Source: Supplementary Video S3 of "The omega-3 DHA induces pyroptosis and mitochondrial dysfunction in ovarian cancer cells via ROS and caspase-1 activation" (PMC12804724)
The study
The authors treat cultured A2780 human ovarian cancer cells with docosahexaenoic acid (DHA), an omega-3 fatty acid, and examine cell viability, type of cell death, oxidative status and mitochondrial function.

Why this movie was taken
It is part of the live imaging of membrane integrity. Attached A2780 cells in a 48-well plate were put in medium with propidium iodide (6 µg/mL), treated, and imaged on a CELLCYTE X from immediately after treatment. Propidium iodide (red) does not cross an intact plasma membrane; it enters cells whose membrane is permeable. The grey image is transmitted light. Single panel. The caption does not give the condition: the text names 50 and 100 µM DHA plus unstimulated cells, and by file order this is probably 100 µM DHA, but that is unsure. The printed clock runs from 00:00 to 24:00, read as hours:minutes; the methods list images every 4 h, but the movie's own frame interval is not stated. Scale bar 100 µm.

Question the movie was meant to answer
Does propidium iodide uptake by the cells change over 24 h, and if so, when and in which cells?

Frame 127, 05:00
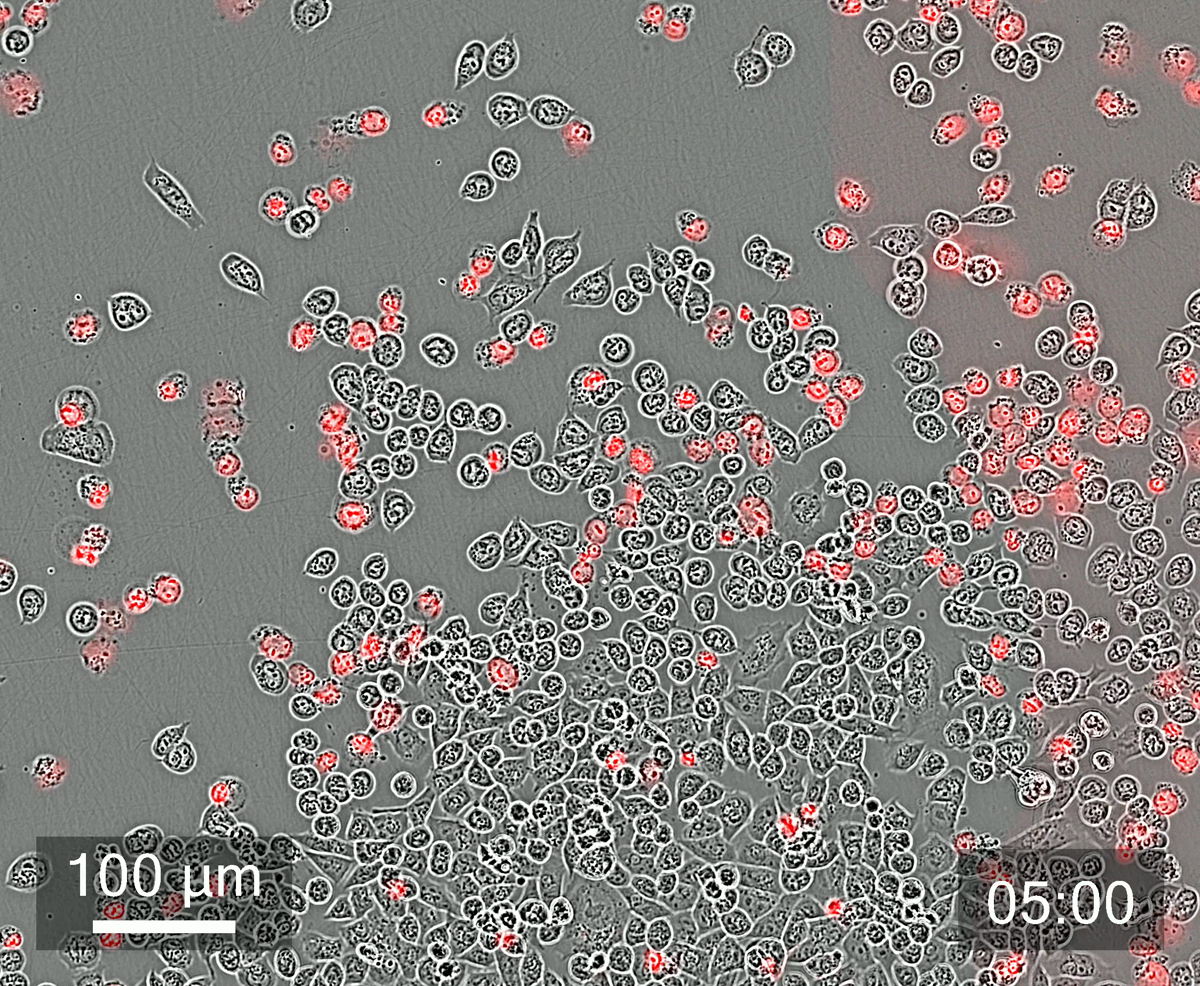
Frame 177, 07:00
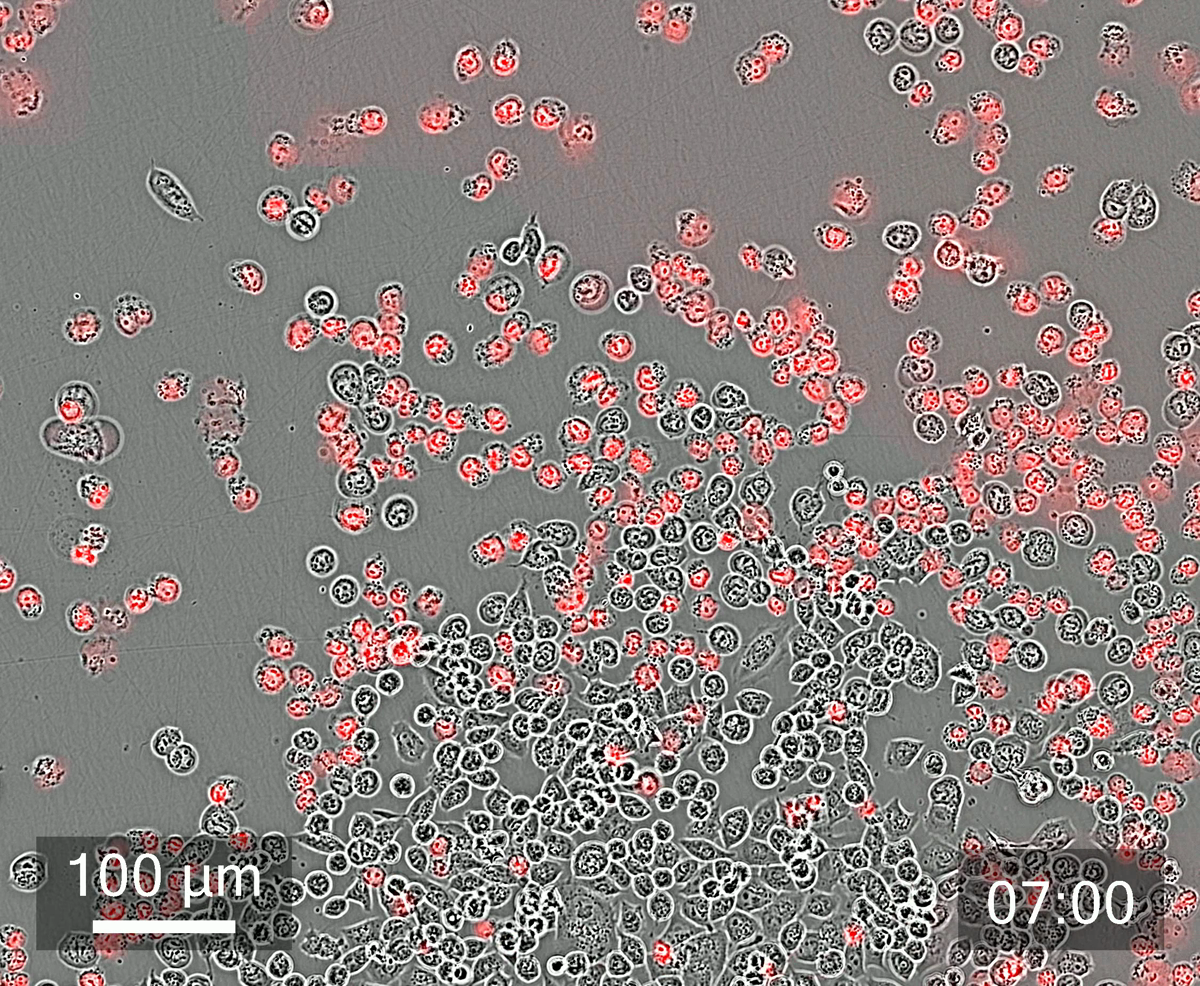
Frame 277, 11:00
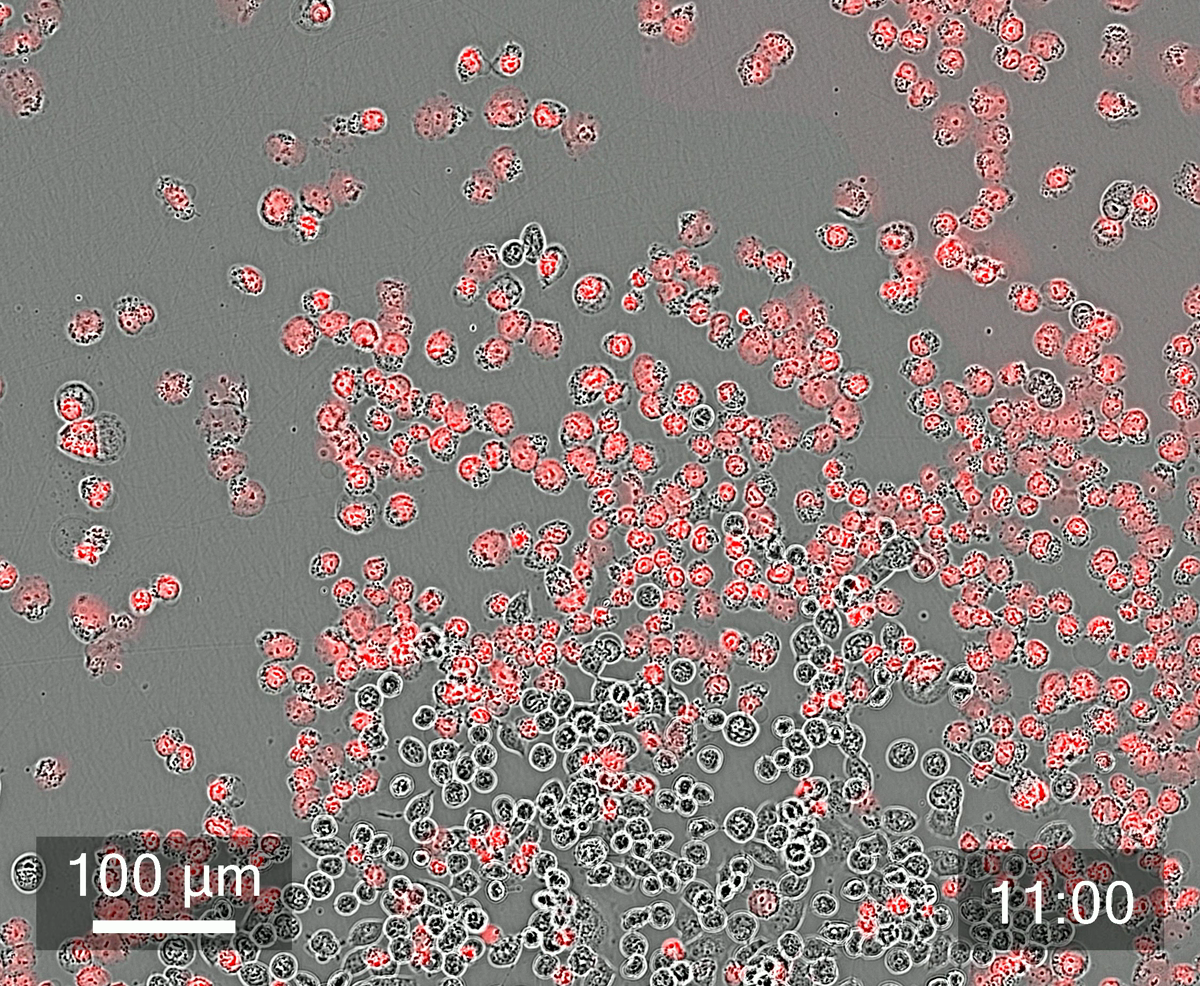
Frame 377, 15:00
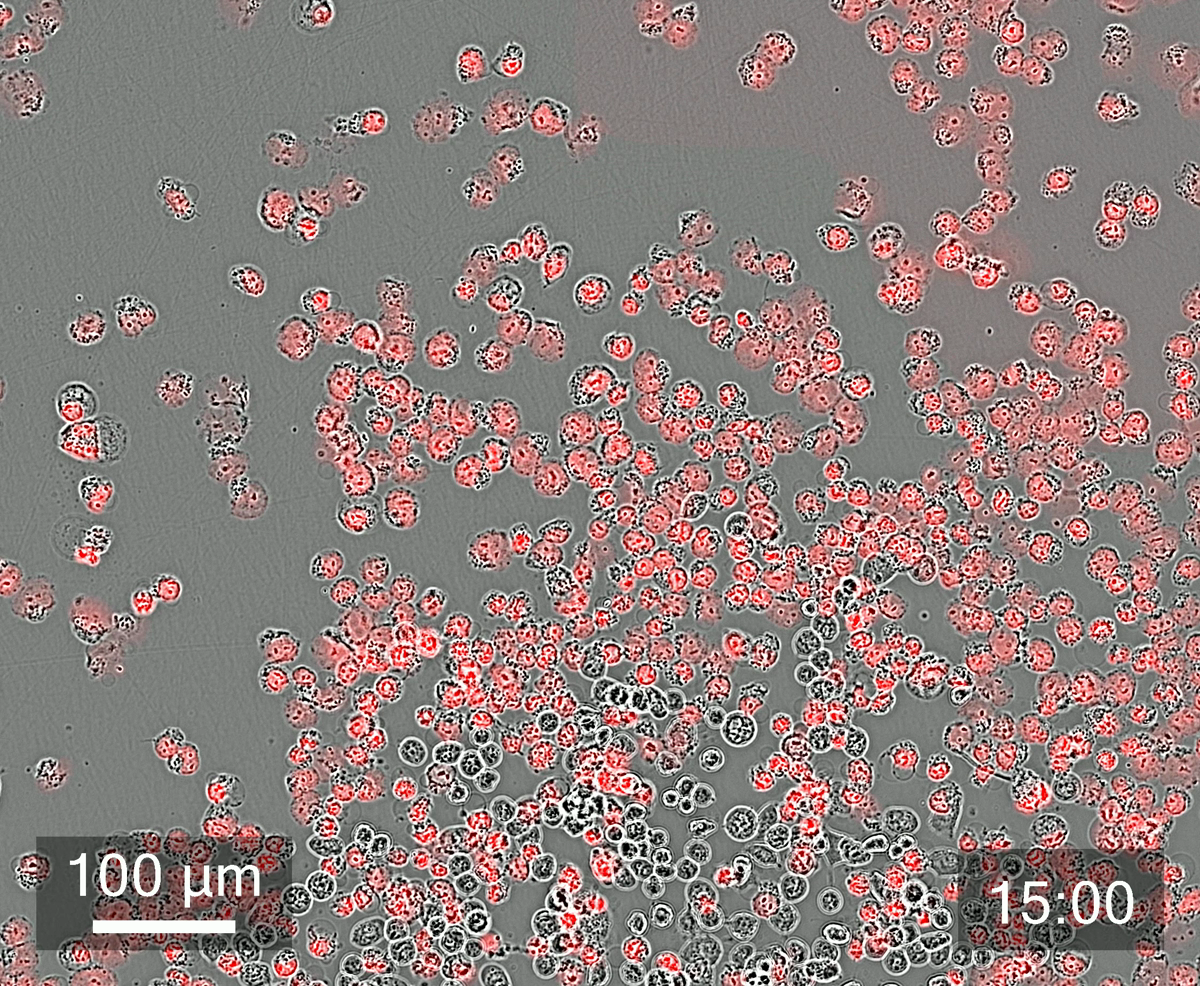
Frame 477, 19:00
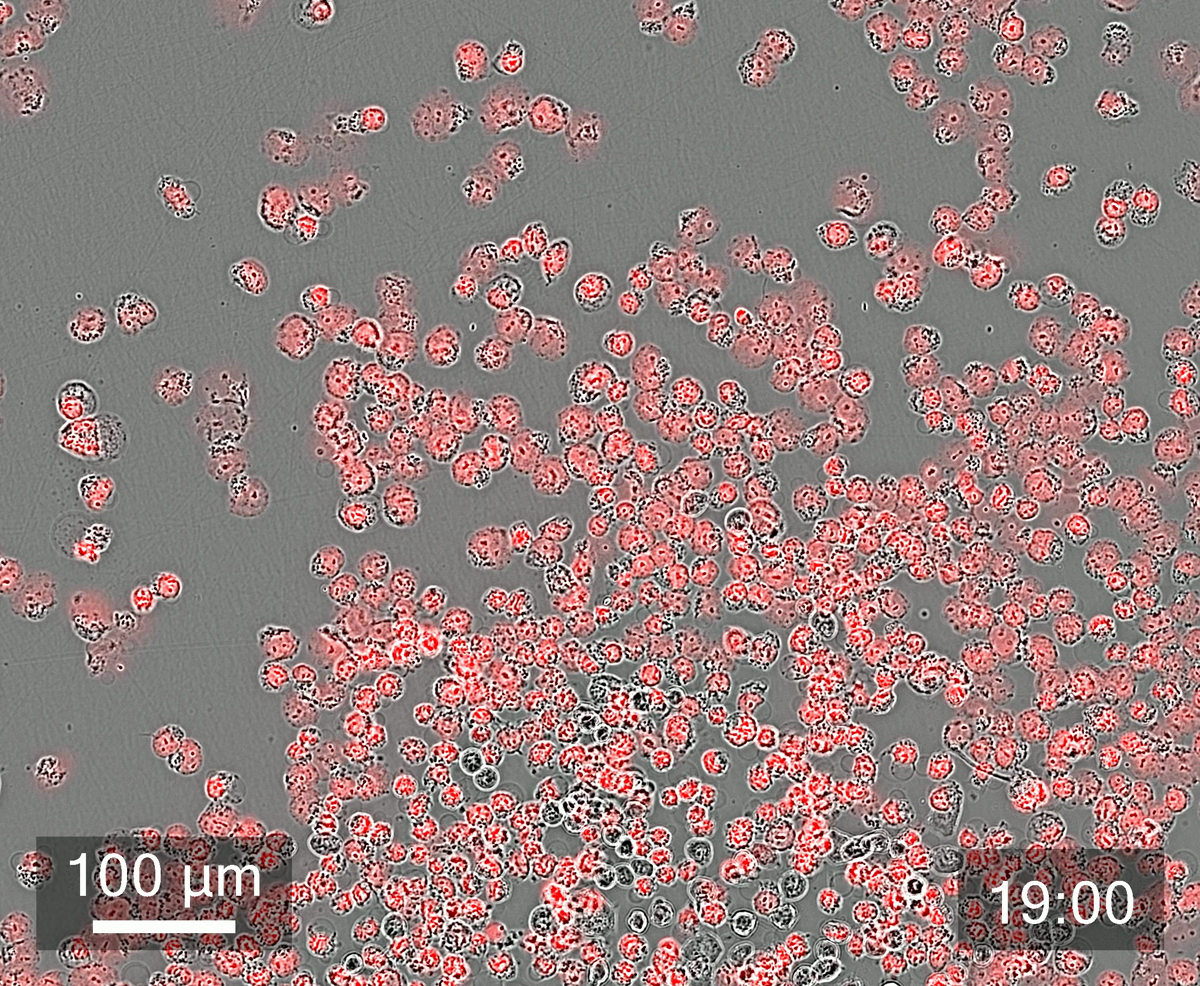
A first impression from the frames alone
The interior seems to be delayed mainly between rounding and membrane rupture, not in rounding itself. Seen: many deep sheet cells have contracted, rounded and separated by about 07:00-11:00, but many take up propidium iodide only at 15:00-21:00. Followed outer cells often go from round to stained within one to a few hours. The lag therefore seems to lengthen with depth. Inference: the cells sense the insult and lose adhesion, while something later (antioxidant reserve, membrane repair, a lower peroxidisable lipid load) holds back lysis. A dose difference alone should delay both steps, so comparing the two lags could separate exposure from tolerance. Some low sheet cells stay flat much longer, so the pattern is not uniform.

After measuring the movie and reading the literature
Crowded cells round late, then burst later still
In one movie of ovarian cancer cells given a high dose of an omega-3 fatty acid, cells deep in a crowded patch balled up about four hours later than cells outside it and most (15 of 18 followed) then waited five hours or more before their membranes leaked; a small sample of sparse cells at half the dose was similarly slow, so the cause could be a lower effective dose rather than greater toughness.

What came out against the finding: rounding is itself delayed in the interior, and the proposed way of telling tolerance from dose fails in the paper's own half-dose movie. The tests that would show a cause (DHA by position, a lipid-peroxidation sensor, repair inhibitors, replicate wells) cannot be run on these files.

A2780 cells given 100 uM DHA die in two visible steps. They pull in and round up while still excluding propidium iodide; later the membrane fails and the cell turns red and granular. The movie holds 25 hourly images with little drift. Dye entry was timed automatically at 450 positions and becomes later with depth. For 66 of 72 sampled cells I scored rounding by eye in shuffled strips with depth hidden.

Cells outside the sheet rounded at a median 3.5 h and stained 1.5 h later; cells deeper than 80 um rounded at 7.5 h and stained 8 h later. A lag of 5 h or more was seen in 15 of 18 deep cells, 7 of 15 at 40-80 um and 8 of 33 nearer the edge or outside. Rounding at 7 h or later was seen in 13 of 18 deep cells and 5 of 48 others. So the long rounded, intact phase is real in this field, but it adds to a rounding delay of almost four hours. The ratio of the two times does not rise significantly with depth (p 0.10), a coarse tile measure found no lag trend, and depth is tied to one part of the image.

At 50 uM, 7 of 10 stained cells outside the sheet also lagged 5 h or more (medians: rounded 6.5 h, lag 7 h). They differ from outer cells at 100 uM and could not be distinguished from deep ones. That set is small, was scored unblinded and contains only cells that stained. It shows that a long lag need not mean tolerance; it does not prove that dose explains the interior. Lower effective dose in the crowd is my best guess; crowding-induced tolerance or repair is untested. Neighbours stain closer in time than shuffled cells in the same strata, which may be leftover gradient. The untreated movie shows no such progression.

The paper shows bulk PI and red-only stills and, in the passages searched, comments on neither position nor rounding. Rounding before PI entry, with repair delaying death, is known in ferroptosis; density blunting drug effect is old. What is left as new is the two-step timing by depth, in one field, and the half-dose resemblance. The next test is to refresh DHA or scale it per cell across densities.

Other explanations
(1) Crowding changes cell tolerance (antioxidant reserve, Hippo/YAP state, repair, lipid load): about 30%. For: lag depends on depth after controlling for rounding time (partial rho 0.47), and in cells matched on rounding at 3-6 h (5 deep cells only). Against: rounding is delayed too; half dose gives a similar phenotype. Untested, not excluded. (2) Neighbour-to-neighbour influence on lysis: about 10% as a contributor. For: neighbours stain closer in time (mean difference 3.1 h) than cells shuffled within depth and x strata (3.6-4.0 h). Against: leftover gradients inside strata can give this; a known ferroptotic front (5.5 um/min) would cross this field in about 2-3 h, much faster than seen. (3) Scoring or display artefact: about 5%. Moving red tint handled by local background subtraction; bias would have to reach 4 h. (4) Well-position gradient instead of depth: about 5%, not excluded; nearly all deep positions are in one part of one field (82 of 83 at x<850) and, within the deep zone, PI onset rises with y (rho 0.42). In a joint fit y carries rounding more than depth does, while depth carries lag.

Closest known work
Nearest: PMC8167089 (opened, passages): single-cell rounding and PI entry timed in erastin/RSL3 ferroptosis, with ESCRT-III delaying death. Same: a measurable, modifiable lag from rounding to rupture. Differs: no position or density, no DHA. PMC2001630 (opened, passages): inoculum effect; dense cultures blunt several drugs, partly by inactivating them. Differs: leukaemia-lymphoma lines, clonogenic endpoint. PMC12373837 (opened, passages; abstract): low YAP/TAZ activity protects lung cancer cells and neighbours from ferroptosis; Gch1 tested at low and high density as a YAP/TAZ-inhibiting condition. Differs: no two-step timing. PMC11639682 (opened, passages): ferroptotic trigger waves. PMC12078387 (opened, passages): bulk PI-count kinetics of DHA-treated prostate and colorectal cells; no rounding or position. PMC8717939 (abstract only): density and ferroptosis in liver cancer cells. What is left as new: timing of the two steps by depth in a DHA-treated sheet (66 cells, one field), and the similarity to sparse cells at half dose (10 cells).

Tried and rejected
Tile half-times of covered area and texture contrast: covered-area half-time rose with coverage (rho 0.56), agreeing that rounding is later inside; PI-minus-area showed no trend (rho 0.05), PI-minus-contrast did (rho 0.43), but contrast and PI half-times often fired on frame-to-frame changes, early debris or red tint, so neither is used. Local coverage as driver: none once depth is included (partial -0.05), depth partial 0.28. Random S2 cells by eye (22 scored, most censored at 24 h; Kaplan-Meier 57% still unstained 7 h after rounding): supports long lags at 50 uM, but some shapes were ambiguous. S2 PI peaks by depth: no onset by 24 h in 3 of 40 outside, 12 of 37 at 0-40 um, 4 of 7 deeper; not normalised to cell number, so not used as proof of protection.

